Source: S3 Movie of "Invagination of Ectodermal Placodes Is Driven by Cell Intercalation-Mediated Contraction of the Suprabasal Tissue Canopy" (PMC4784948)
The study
The authors ask what physical processes shape the early tooth placode, a local thickening of the embryonic mouse oral epithelium, as it invaginates into the mesenchyme below. They use cutting experiments, live imaging and inhibitors on cultured slices.

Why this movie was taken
It is one of the cutting experiments, made to test for mechanical tension in the superficial layers. Living frontal slices (about 250 µm thick) of wild-type CD1 mouse embryos at E12.5 were cut by hand with a fine insulin needle and filmed on a dissecting microscope, starting with minimal delay after the cut. There is no fluorescent marker; the image is greyscale. Left panel: molar tooth primordium with a fine incision through the suprabasal layers (the layers above the basal cells), intended to leave the basal cells intact. Right panel: a similar superficial cut in thick nasal epithelium, a nearby non-invaginating tissue, for comparison. Each panel has its own clock (mm:ss), 5 s per frame; the left clock stops at 00:55, the right at 01:15. No scale bar is given.

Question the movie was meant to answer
What, if anything, happens to the incision and the tissue around it after a superficial cut, and does this differ between the two epithelia?

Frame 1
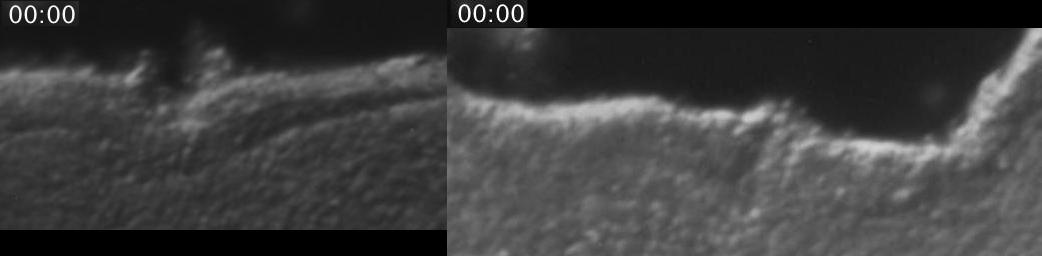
The molar primordium at E12.5 is a stratified thickening of the oral epithelium. Its basal cells sit on a basement membrane against the mesenchyme, and suprabasal cells pile up above them, joined by cell-cell junctions. As the placode bends inward, something must narrow its top or push its base down. One candidate is the suprabasal sheet, whose cells could pull on one another through actomyosin and cadherin junctions and stretch like a taut canopy across the placode. Cutting tests this: if the layer carries tension, the severed edges should spring apart within seconds, before cells can crawl, divide or mount a wound response. If it is slack, the slit should stay as the needle left it. Nasal epithelium, thick but not invaginating, shows what cutting alone does.

At the first time point the molar surface is already broken. Ragged cell clumps, probably needle-torn suprabasal cells, stand up on either side of a small notch, while the tissue beneath looks continuous, though single basal cells cannot be resolved in this unlabelled view. The nasal surface has only a small, rough irregularity near its step, probably the cut, with no obvious gap. Some recoil may have preceded filming, so this opening is a baseline rather than evidence of tension.

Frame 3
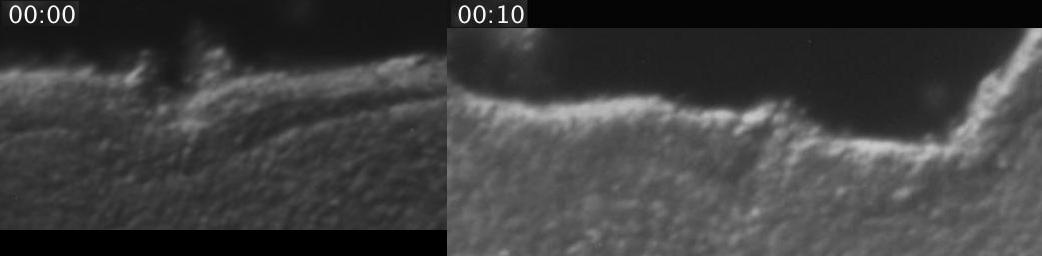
The nasal epithelium stays put through its first 10 seconds after filming begins. The roughened spot near the step, probably the cut, neither gapes nor deepens, and the surface on both sides keeps its contour. Recoil of a taut cell layer, in other cut epithelia, is usually fastest in the first seconds, as stored elastic stress is released against viscous drag from neighbouring cells. A still edge here therefore suggests that the superficial nasal cells carry little tension along the surface, or that their attachment to the thick tissue beneath holds them in place. A recoil finished before the first frame, or a cut too shallow to sever the load-bearing cells, could look the same.

The molar tissue gives no new evidence yet: its clock is still at 00:00, so its unchanged notch is a held image and does not show that the suprabasal layer is slack.

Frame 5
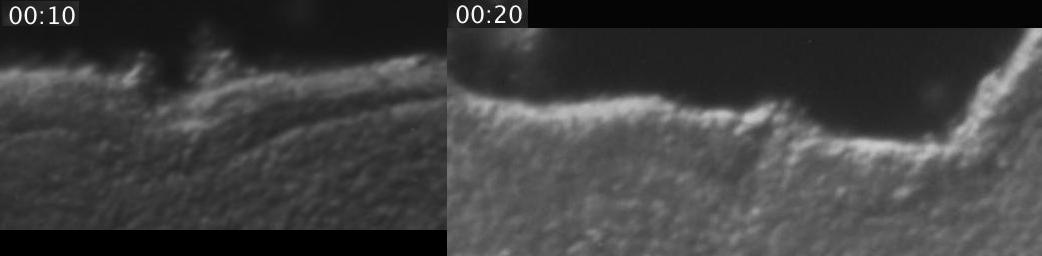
The cut molar epithelium recoils over its first 10 seconds, its severed superficial layer retracting from the notch on both sides. The lip on one flank and the intact surface of the more distinctly layered flank separate by about 15% of the notch's starting width, more in the first 5 seconds than in the next. The torn clump travels farthest and may be partly loose, but the smooth surface just beyond it moves the same way, while surface far from the cut on either side hardly moves. Opposite movements that fade with distance argue against slice drift or debris alone. They are what I would expect if suprabasal cells had been pulling on each other and now shorten. The notch floor barely moves sideways and deeper tissue follows less, so resistance probably comes from below.

The nasal epithelium still does not open by 20 seconds. This strengthens the contrast, provided its cut reached comparable layers.

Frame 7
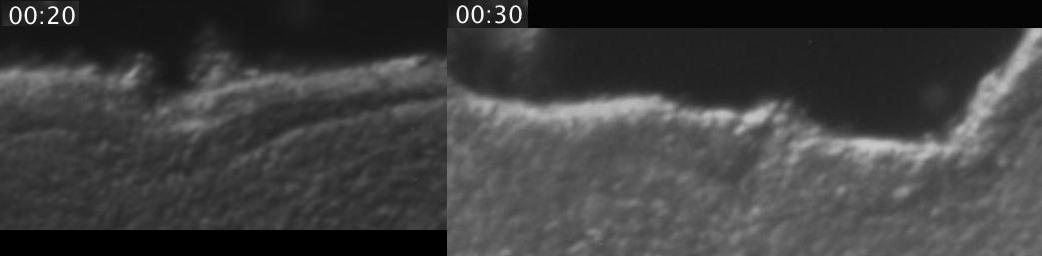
The molar epithelium keeps relaxing between 10 and 20 seconds, more slowly than before. Its two sides separate by roughly a further 7% of the notch's starting width, about half the gain of the first 10 seconds. The lip, the torn clump and the intact surface beyond the clump all go on moving away from the gap, so the spreading involves the layer itself as well as the clump. Deceleration fits viscoelastic recoil: severed suprabasal cells lose stored tension while viscous drag and attachment to the uncut cells below slow them. The notch floor again hardly moves sideways, as an anchored base would behave. The lips do not draw together, as expected this early: actomyosin-driven wound closure in other epithelia generally takes minutes.

The nasal epithelium remains closed at its presumed cut through 30 seconds, which makes a slowly developing recoil there less likely, though a very shallow cut remains possible.

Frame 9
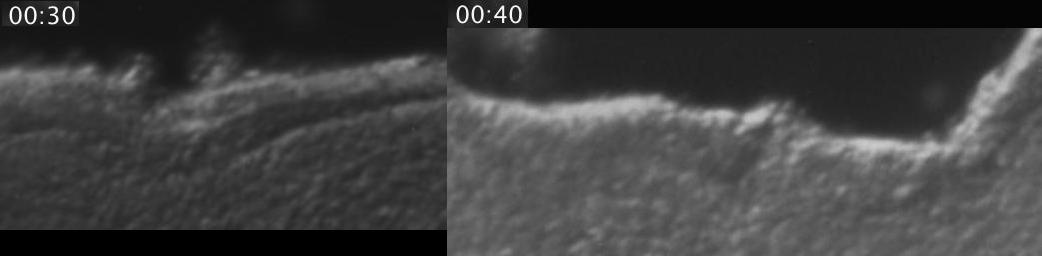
The molar epithelium is still opening between 20 and 30 seconds, but more slowly, adding about 5% of the notch's starting width. The lip creeps only slightly; most of the gain is on the more distinctly layered flank, where the clump and the intact surface shift together. Deeper layers of that flank, including the boundary with the mesenchyme, also follow by a smaller amount. Retraction at the top therefore seems to drag the tissue beneath, as expected if suprabasal cells are joined to the cells below. Slow continued movement suits a damped elastic layer approaching balance; a notch simply left by the needle would give no such slowing, two-sided movement. The amount of tension before the cut cannot be read from this alone.

The nasal epithelium shows no opening through 40 seconds, its presumed cut still closed. The contrast now rests on movement as well as on an open versus a closed cut, though comparable cutting depth still matters.

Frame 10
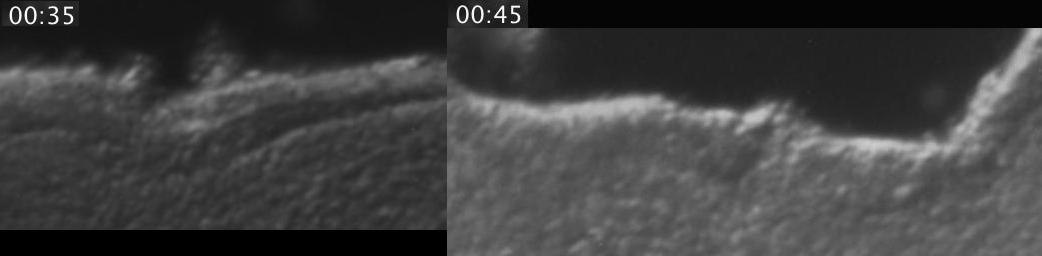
The molar epithelium pauses between 30 and 35 seconds, with no separation of its two sides larger than frame-to-frame variation. Only the torn clump may creep a little farther from the gap. After the decelerating spread of the first 30 seconds, this suggests that most of the stress the cut could release has gone and that the superficial layer is nearly balanced by the tissue below. The retracted lip and flank do not come back, so their displacement is not a brief wobble of the slice or a needle dent recovering. Slow creep could still be hidden in so short an interval.

The nasal epithelium likewise shows no opening through 45 seconds, and its presumed cut does not deepen. What distinguishes the tissues is the open molar notch present when filming began, plus the widening since then.

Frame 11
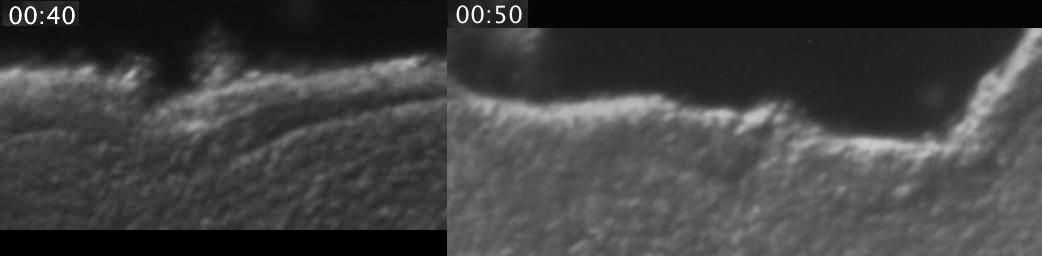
The molar epithelium is close to mechanical balance from 35 to 40 seconds. Any further widening amounts to a few percent of the starting width at most, near the limit of what can be followed, and there is no closure. The tissue under the notch does not bulge up into the gap. Removing the superficial cover has therefore not let deeper cells visibly herniate over these seconds, probably because their junctions and attachment to the tissue below still hold them. The brief brightening at 40 seconds affects all of the tissue alike and is not a cellular response. A slower change in the placode's curvature, over minutes, would not be detectable here.

The nasal epithelium shows no opening through 50 seconds, its presumed cut still closed. With the molar recoil now largely spent, this further stillness makes a delayed nasal recoil unlikely.

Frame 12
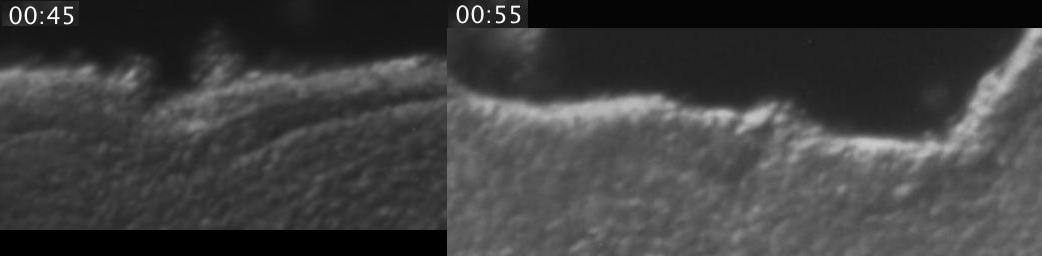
The molar epithelium changes very little between 40 and 45 seconds: its severed sides hold their spacing to within a percent or two of the notch's starting width. The slight dimming affects all of the tissue alike, reversing the brightening of the previous frame, so it does not mean that the epithelium is thinning. Since about 30 seconds the gap has crept at most slightly, much less than during its earlier spread. The suprabasal layer therefore probably has little unbalanced stress left, its remaining tension being carried by attachment to the uncut cells beneath. This does not tell us how much tension there was before the cut.

The nasal epithelium shows no opening through 55 seconds, and its presumed cut stays closed. The two tissues still differ in the same way, with no new evidence about the cause.

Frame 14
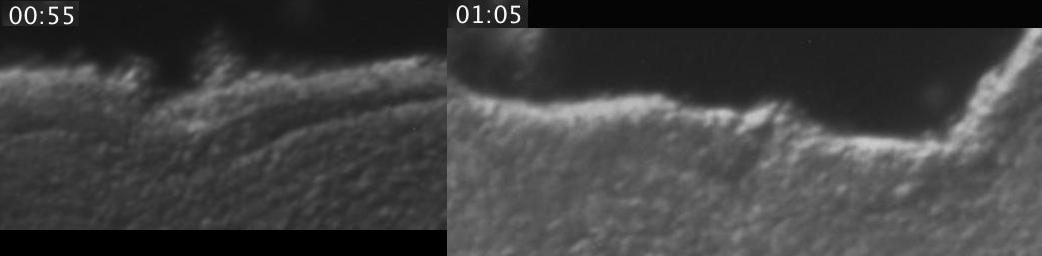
The molar epithelium barely moves between 45 and 55 seconds, where its recording ends, and the notch stays open. Over the whole record the two sides separated by about a third of the notch's starting width: about half of this came in the first 10 seconds and most of it by 30, before the movement faded. That course fits a taut suprabasal layer releasing stored stress against viscous drag and coming to rest against uncut cells. Intact surface moved as well as the possibly loose clump, strongest beside the cut and hardly at all far away. Deeper tissue splayed apart less, so the layers appear mechanically coupled. The notch was already open when filming began, so the first part of any recoil is missing.

The nasal epithelium still shows no opening through 65 seconds; its slow, steady sliding is shared by deeper tissue and does not separate the sides of its presumed cut. Cutting thick epithelium therefore need not leave a gap, though unequal cut depth could still explain the difference.

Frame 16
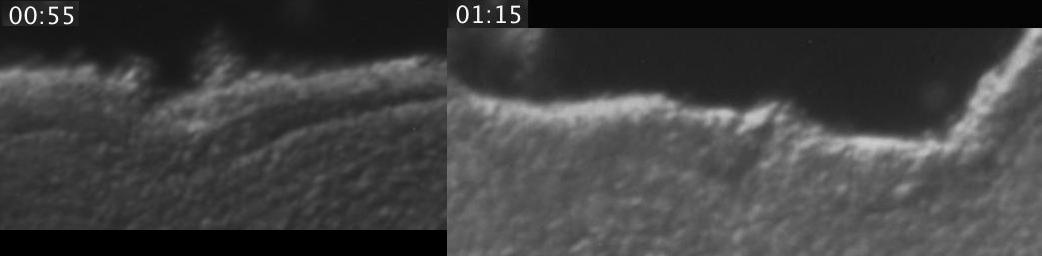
The nasal epithelium ends its recording at 75 seconds with no recoil. One side slides slowly toward the presumed cut together with the tissue beneath it, at a steady pace, which looks like the slice settling; the two sides do not separate. The faint dark band running obliquely into the tissue below the roughened spot, possibly the track of the needle, does not widen. If that band is the incision, the cut went well below the surface and its faces still lie together. That would weaken the idea that this cut was simply too shallow, and suggest that the superficial nasal cells pull little on one another. The band could equally be ordinary tissue texture, so cut depth remains unsettled.

The molar panel is now a held image and adds nothing. The two-sided, slowing molar recoil against a nasal cut that never opens supports suprabasal tension in the placode that is weaker or absent in nasal epithelium. A single pair of hand cuts cannot exclude differences in depth or needle damage.

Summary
The molar placode is a stratified epithelium whose suprabasal cells may form a taut canopy, pulling on one another through junctions and actomyosin while basal cells anchor them below. In the related incisor bud, myosin II is needed for suprabasal cell adhesion, convergent movement and invagination (PMC11192418). Cutting a taut layer should make its edges retract within seconds. The molar cut is already open at 00:00, then widens by about a third of its starting width. Both sides retract in opposite directions: about half of the widening comes by 00:10, most by 00:30, and little follows to 00:55. The torn clump moves farthest, but intact surface beside the cut moves too, and surface far away hardly does. Deeper tissue also splays apart, by less. This slowing course fits viscoelastic recoil of a layer coupled to the tissue beneath. The nasal epithelium shows no opening at its presumed cut from 00:00 to 01:15, only a slow, steady sliding shared by deeper tissue.

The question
Largely answered for these two slices. The molar incision gapes, widens with a decelerating two-sided recoil (00:00 to about 00:30), and stays open to 00:55. The nasal cut remains closed throughout (00:00, 00:20, 00:45, 01:15). The two epithelia therefore respond differently, and the direction, spatial decay and slowing favour tension in the molar suprabasal layer that is absent or much weaker in nasal epithelium. In the study's lateral-cut movie (S2, left), where the cut is at the side instead, the flanks of the tooth primordium move toward each other, the opposite response and what a pulling canopy would produce. Limits remain: the first part of any recoil preceded filming, the depth of both cuts is uncertain, and there is one example of each. The movie does not identify the force-generating cells or show that tension drives invagination.

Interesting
First, retraction reaches farther from the notch on the more distinctly layered flank than on the other, even in intact surface. Tension or anchorage could differ across the placode, or the cut may have been off-centre or slanted. Confidence is moderate in the difference and low in its cause. Laser cuts at several positions in membrane-labelled slices, with recoil tracked in intact cells, would test this.

Second, tissue below the cut moves apart as well, less than the surface, including the boundary with the mesenchyme under one flank. Releasing the canopy probably lets deeper layers follow, which would mean that the layers are mechanically coupled. Confidence is moderate, because a slight focus change alters texture near the notch and some of the mesenchyme may have been cut or disturbed. Confocal stacks before and after cutting would show how deep the coupling goes.

Third, the molar recoil takes tens of seconds to fade, and the gap then stays open without closing. Slow relaxation suggests strong damping by the surrounding tissue, and wound closure, if any, is slower still; confidence is moderate. Filming for an hour, with and without myosin inhibition, would show whether closure follows; inhibiting before cutting would test whether opening needs contractility.

